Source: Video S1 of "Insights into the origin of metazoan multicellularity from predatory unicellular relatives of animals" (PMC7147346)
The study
The authors describe the cell structure, behaviour and life cycle in culture of three recently discovered single-celled holozoans, Syssomonas multiformis and two Pigoraptor species, using light and electron microscopy, to inform ideas on the origin of animals.

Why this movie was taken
It is part of the basic description of living Syssomonas multiformis, here a flagellate cell swimming. The clone (Colp-12, from a freshwater pool in Vietnam) was grown with the bodonid flagellate Parabodo caudatus and bacteria, and live cells were observed at 22 °C. There is no treatment and no fluorescent marker: the blue is background, not a stain. The paper's live imaging used a 63x water-immersion objective with differential interference contrast and an analog video camera; the caption does not repeat this for this movie. Single panel inside a black border. No clock or scale bar is visible in the first and last frames, and the frame interval is not stated. Many frames are duplicates (951 frames).

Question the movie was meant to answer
How does the cell move, and what do its body and any visible flagellum do as it swims?

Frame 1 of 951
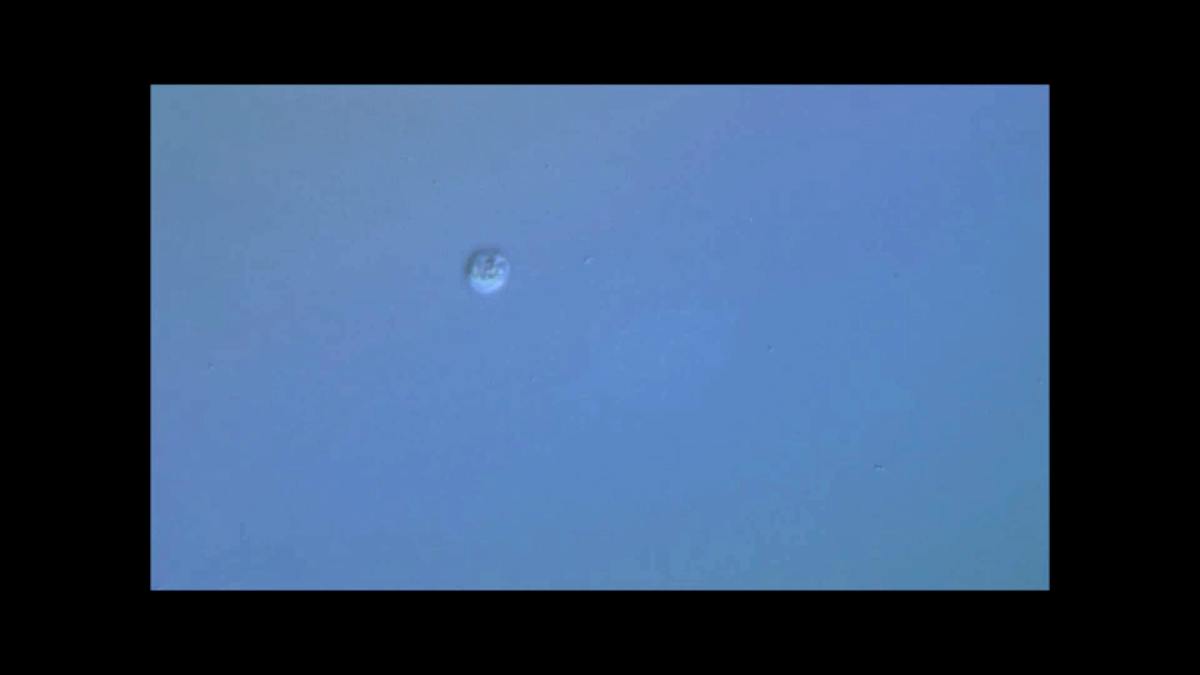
Syssomonas multiformis is a predatory unicellular relative of animals. From other work, its swimming stage is a naked, roundish cell with a single flagellum that emerges from the cell and points backward. As in other opisthokonts, such as choanoflagellates and animal sperm, dynein motors slide the microtubule doublets of the axoneme to make bending waves, which push the cell body ahead of the flagellum. At this size viscosity dominates, so the cell cannot coast and should stop almost at once if the beat stops. Swimming would carry it to new water and to prey such as the Parabodo grown with it. The movie tests how that beat translates into travel, turning or rotation of the body.

Here one cell lies alone in open medium, nearly spherical and smooth in outline, with no pseudopodia and no prey attached. Its granular interior probably holds vacuoles and reserve or food inclusions, though none can be identified; the bright lower margin is at least partly relief shading if this is DIC. The tiny specks around it are probably bacteria or debris. No flagellum is resolved, perhaps because it is thin, out of focus or beating fast, so this frame alone cannot show which end leads or whether the cell is swimming.

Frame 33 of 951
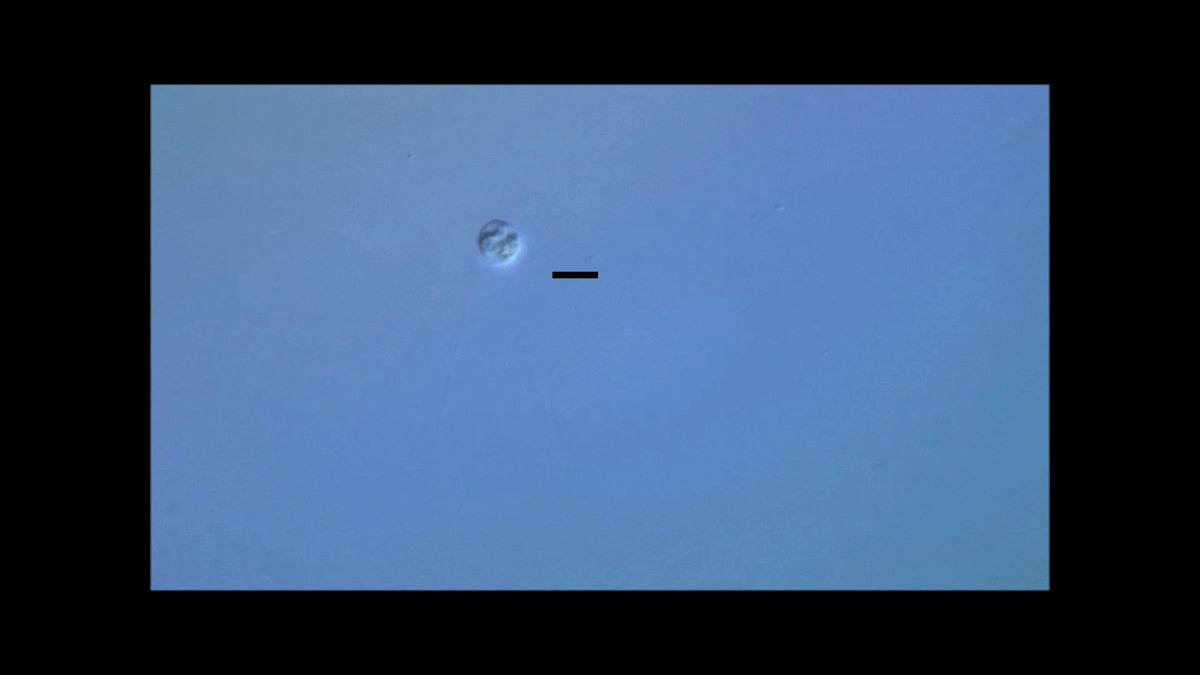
The cell is travelling body first, most likely driven by the single flagellum it trails. It moves by roughly two-thirds of its own diameter, slowly at first and somewhat faster later, while a nearby speck stays put, so this is not simple drift of the medium. A faint filament comes into view behind the cell, pointing away from its direction of travel and extending for several cell diameters. It is probably the flagellum, now visible through a change of focus rather than newly grown, though its junction with the cell is not clear.

The visible stretch is almost straight and shows no travelling wave. Bending may be confined to an unresolved part, or be too small or fast to capture. Its far part barely shifts as the cell advances, as a trailing filament following its own track would, but adhesion or gliding is not excluded.

The inclusions change arrangement while the outline stays round, probably because the body is rotating, although the focus change contributes too.

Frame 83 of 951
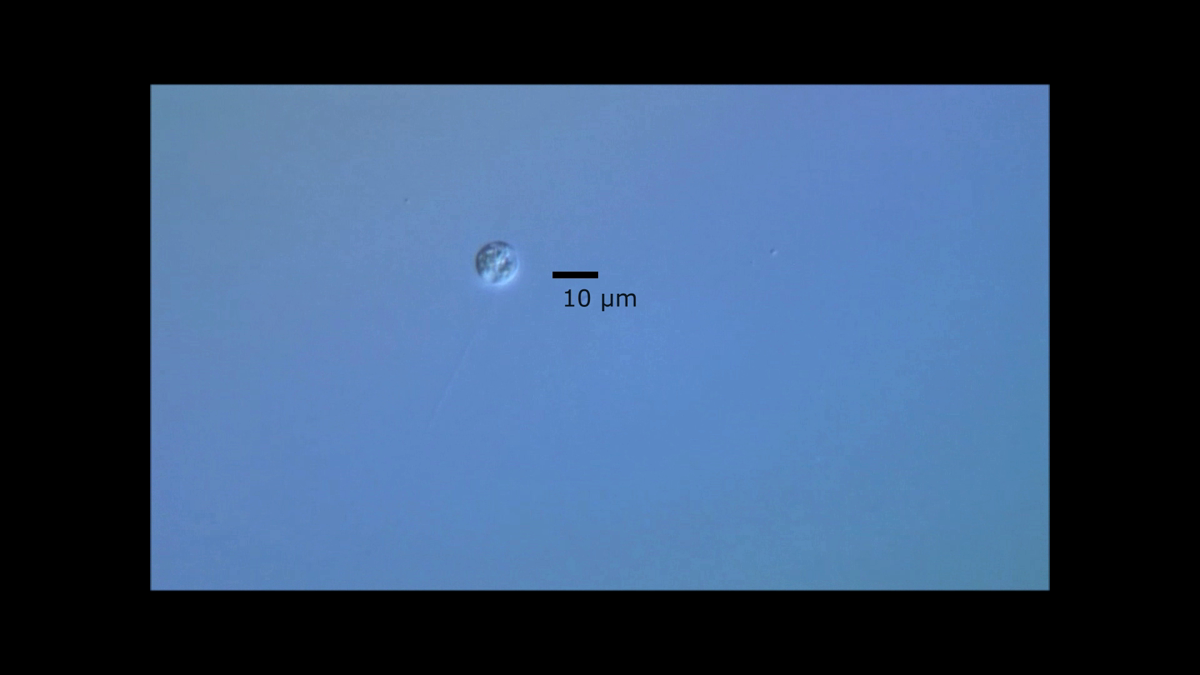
The cell keeps moving body first at a slow, fairly even pace, still trailing its flagellum. Its apparent late slip backward is not a reversal: the separate specks shift together the same way and somewhat farther, so the whole field moved, by stage movement or flow. Measured against them, the cell gains about half its own diameter, roughly 5 µm by the newly labelled scale bar.

The flagellum can now be followed up to the rear of the cell, strengthening its identification, and reaches about 35 µm behind it, some three body lengths. Its visible part changes from a gentle curve to a straighter, more oblique line. That sideways shift argues against a filament fixed along its length to the glass, but no propagating bend is resolved, so the beat that would supply thrust remains inferred.

The inclusions keep changing arrangement while the body stays compact, supporting rotation, probably a counter-turn against torque from a three-dimensional beat. Cytoplasmic movement and focus changes could contribute, and the direction of rotation cannot be read.

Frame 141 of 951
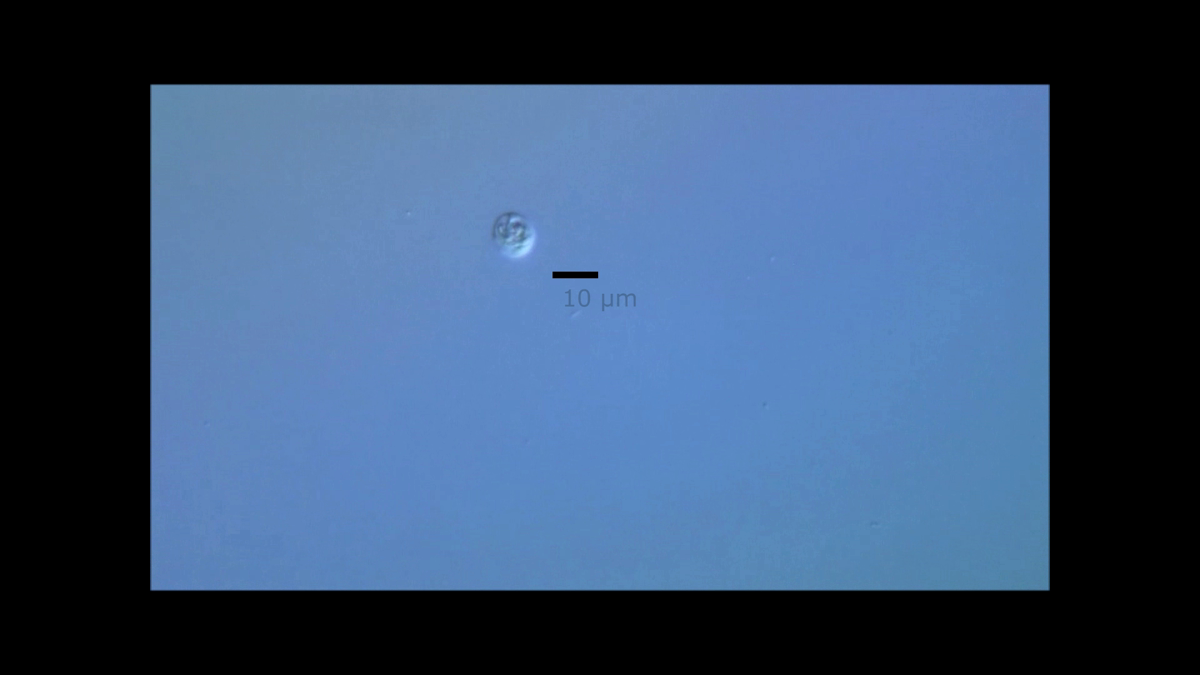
The cell keeps swimming body first and picks up pace. Measured against the specks, which jump together early and then stay almost still, it advances about 10 µm, roughly one body diameter. Most of that gain comes after a slow start, so thrust probably rises, although the beat is still unresolved.

The flagellum trails opposite to this path. Its distal stretch remains visible as the body begins to blur, so the two probably lie at different depths, with the flagellum slanting out of the body's plane. It is lost from view by the end, most likely through focus rather than retraction. The body's brief blurring is probably refocusing, since specks fade and return with it, though a small vertical excursion is possible.

Inclusions rearrange even between similarly sharp views, including a rounded, vacuole-like profile at the end. That strengthens the case for rotation of the body, while its near-spherical outline gives no sign of amoeboid crawling.

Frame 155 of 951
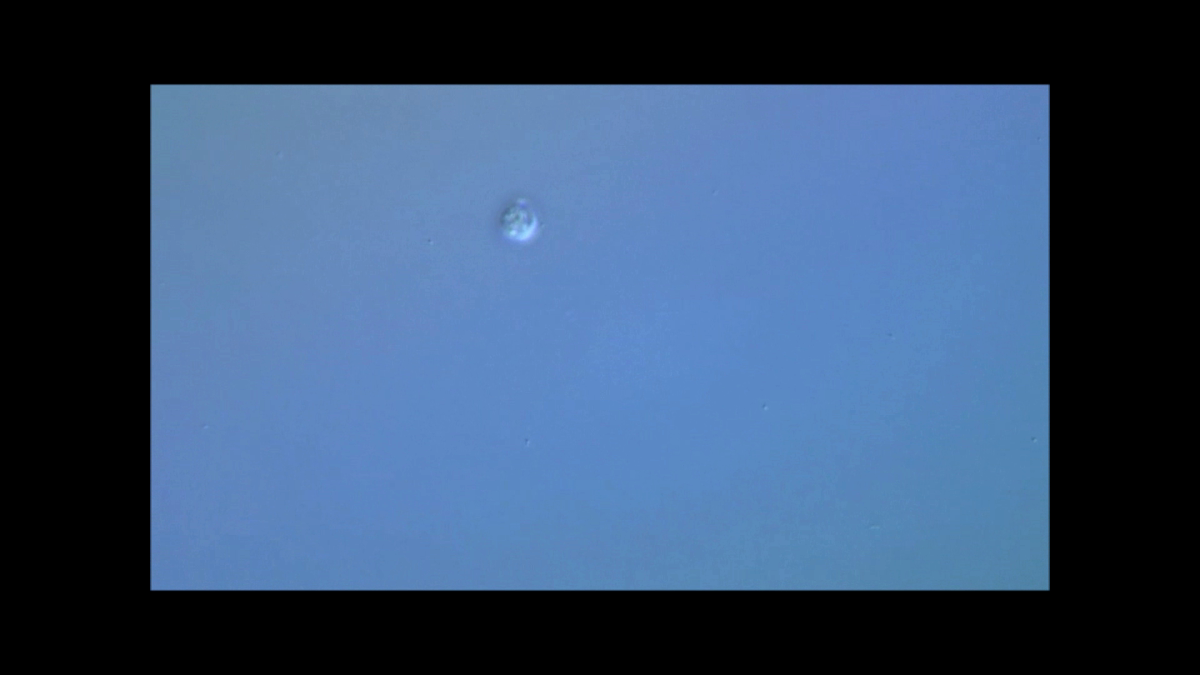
The cell keeps swimming, at a slightly quicker pace than before, advancing between 3 and 4 µm, roughly a third of its diameter, while the surrounding specks barely shift. Its path now leans slightly to one side of its earlier heading. That may be a small turn or part of a helical course, which a rotating body driven by an off-axis beat would follow, but so short a stretch cannot separate the two.

The body looks smaller and softer, and different specks sharpen around it, so the focus has probably moved to another level of the cell. The apparent shrinkage is therefore not contraction. A small pale profile with a faint halo appears at the leading edge; it could be a peripheral vacuole, a slight surface bulge or out-of-focus cytoplasm, and it is too indistinct to call a pseudopodium.

The flagellum is not resolved. A short oblique streak behind the cell had held its place in the field as the body moved on, so it is more likely a bacterium or debris than a piece of flagellum, and it fades with the focus change. Continued progress makes ongoing beating likely, but this interval cannot show its waveform.

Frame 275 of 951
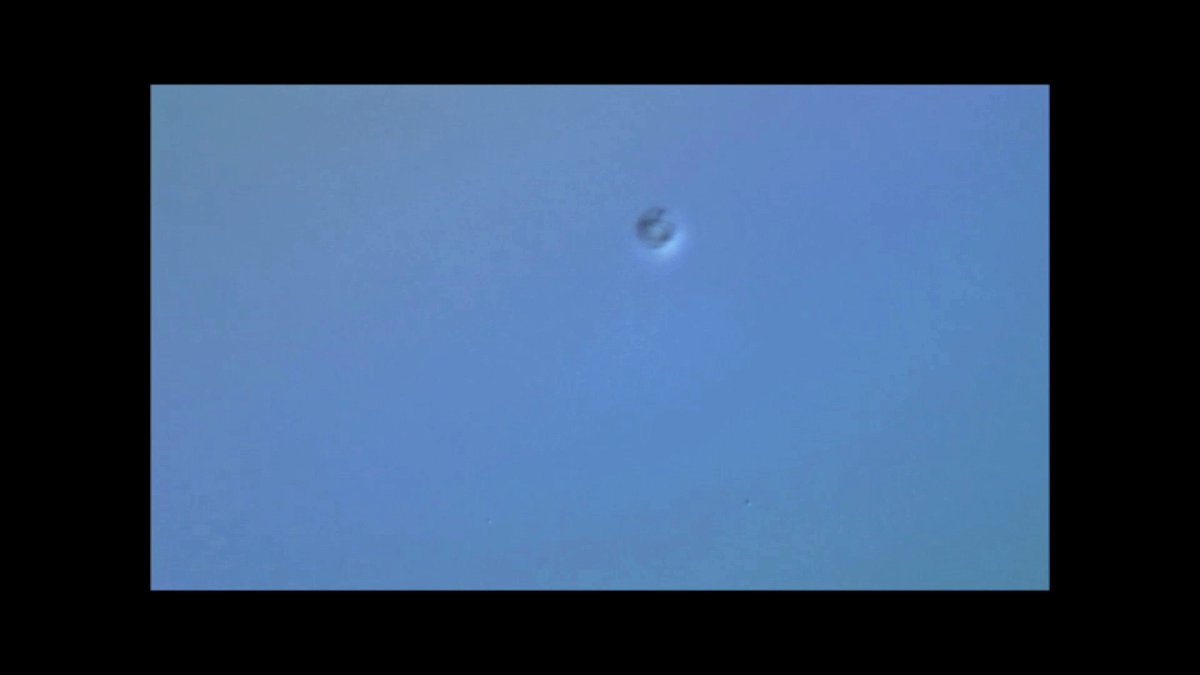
The cell keeps swimming without stopping or turning back, and much faster than before, probably under stronger flagellar thrust. Its own travel is larger than it looks: against specks that can be followed through most of the interval it advances about 60 to 65 µm, some six body diameters, mostly at 40 to 70 µm per 100 frames. The two dips backward in its path are field movement, because the specks shift the same way and farther, so they are not evidence for a helical course. The real path runs fairly straight, leaning to one side of the earlier heading.

The body blurs dark, then pale, then sharpens and darkens again, so it lies on opposite sides of the focal plane at different moments. Swimming up and down through the medium would do this, but so would refocusing by the observer.

The flagellum comes into view for a short stretch late on, as a faint, gently curved filament trailing obliquely from the rear of the body, opposite to its advance and about three body lengths long. No travelling bend is resolved. Inclusions rearrange between sharp views beneath a round outline, which again favours rotation, and the pale leading-edge profile is absent from those views, weakening any case for a pseudopodium.

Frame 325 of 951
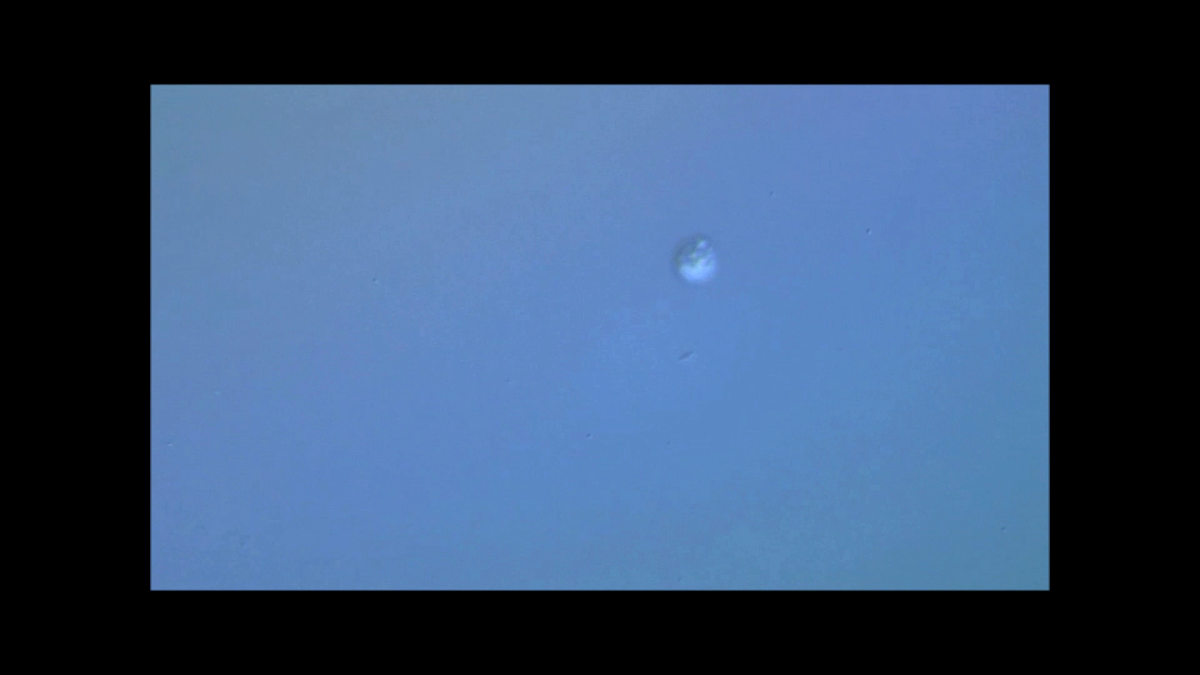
The cell keeps swimming fast and briefly swings to one side and back near the end, as an off-axis flagellar beat could produce. It first gains a little over one body diameter, about 14 µm, along a fairly straight course. An abrupt displacement of over two diameters the other way follows. It is field movement, not reversal, because a streak behind the cell shifts the same way and farther, so the cell still gained ground. Late on, the cell advances about 10 µm while separate specks stay almost still, moving slightly to one side and then back to the other. This real sideways component fits a turn or a helical course, but not even one full cycle is visible.

The short oblique streak stays fixed relative to the separate specks while the cell leaves it about two diameters behind. It is therefore a rod-shaped bacterium or debris, not a piece of flagellum, and the flagellum itself is not resolved here.

Refocusing brings out refractile inclusions, which shift around the body beneath a still-round outline, again favouring rotation.

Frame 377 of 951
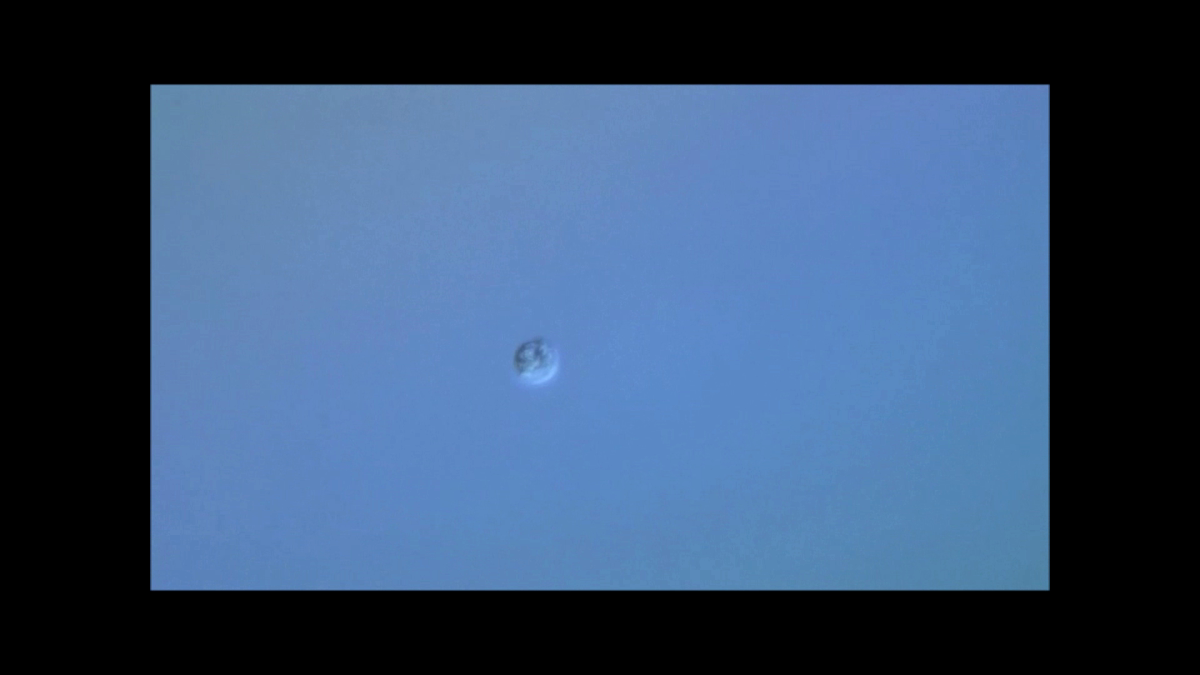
The cell swims a nearly straight course at its fastest confirmed pace so far, most likely under strong, sustained flagellar thrust, and does not continue the veer seen earlier. While the field can be checked, it gains about two body diameters, roughly 22 µm, on the oblique streak behind it, near 110 µm per 100 frames. Its sideways displacement is matched by the streak and a distant speck, so that part is field movement. The streak falls about four diameters behind.

The flagellum comes briefly into view as a nearly straight filament that runs from the rear of the body directly back along its path for some three body lengths. This is a clear sight of it joining the cell, and it leaves no doubt which end leads, but no wave is resolved even at this pace.

The cell then reaches the edge of view and jumps back by five to six diameters, its image smeared, most likely because the observer recentred it. The flagellum is not visible afterwards. The rearranged inclusions remain compatible with rotation, though focus also changed.

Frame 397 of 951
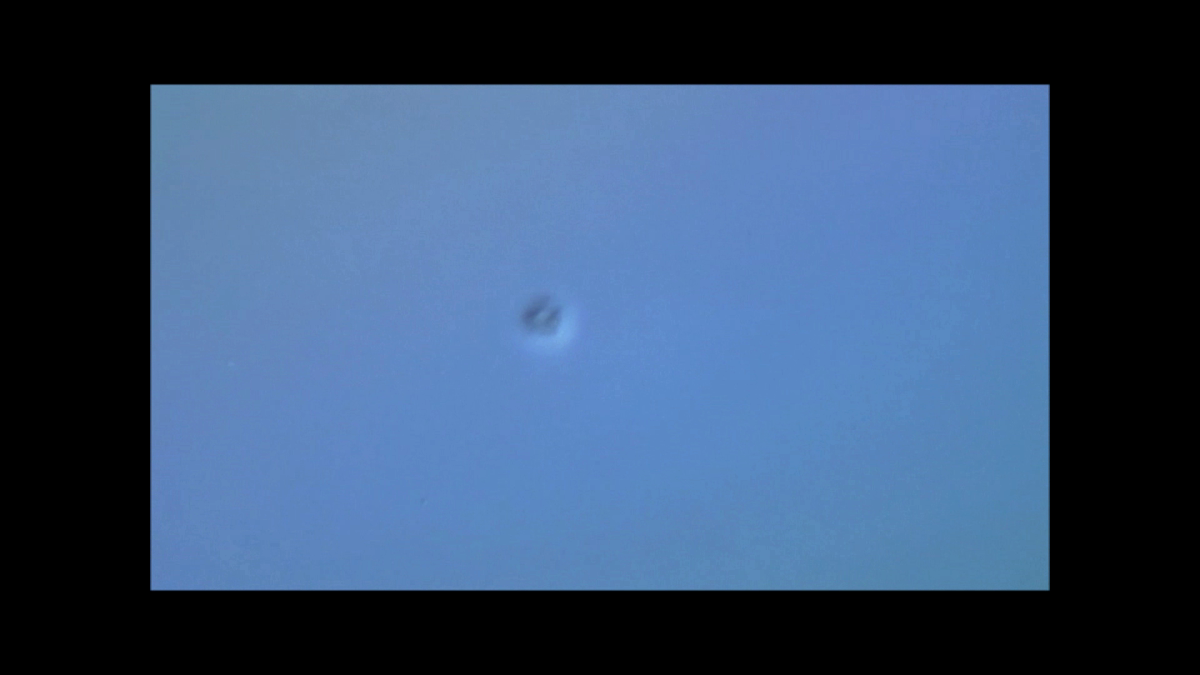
The cell resumes its earlier heading after being recentred, probably still under strong flagellar thrust. It is first carried a little under one diameter backward, the tail of the recentring, and then swims the other way by about one and a half diameters, some 15 µm, at close to the fast pace seen just before. This path continues the earlier one and points directly away from where the flagellum last trailed, so nothing suggests that the cell has turned. Only the last few micrometres can be checked: one faint speck stays still there while the cell moves on.

The refractile inclusions shift within a compact, round outline over several successive views of similar sharpness: a bright spot near one margin gives way to streaks running across the body. Rotation of the whole cell, probably a counter-turn to a three-dimensional flagellar beat, explains this well, although cytoplasmic streaming and small focus changes could contribute.

The cell finally blurs and its inclusions merge, meaning it has left the focal plane by swimming vertically or through refocusing. The flagellum stays unresolved.

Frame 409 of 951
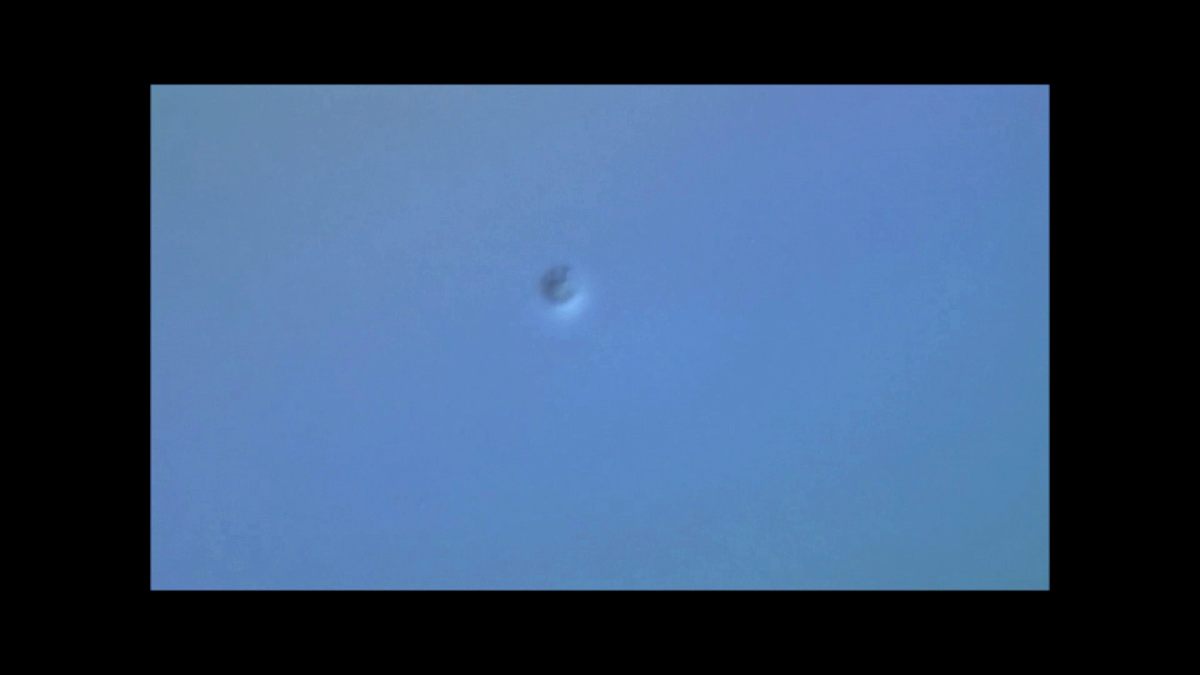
The cell keeps swimming while passing out of focus and back, and this time its travel is better supported. It advances by a little under one diameter, roughly 8 µm, while a faint distant speck stays almost still for as long as it can be seen, so most of this gain is probably the cell's own. Progress comes in an early push, a near-halt while the body is most blurred, then a quicker advance leaning to one side. The halt could be an error in locating a blurred body, but the lean fits a turn or part of a helix.

The distant speck persists while the body dissolves into a diffuse shadow, and is lost as the body sharpens. This favours a vertical excursion by the cell, which the observer then refocused to follow, but the speck also changes contrast, so refocusing alone remains possible.

The inclusions return rearranged around a notch-like pale area, compatible with rotation; this is more likely internal relief than a feeding pocket. The flagellum stays unresolved.

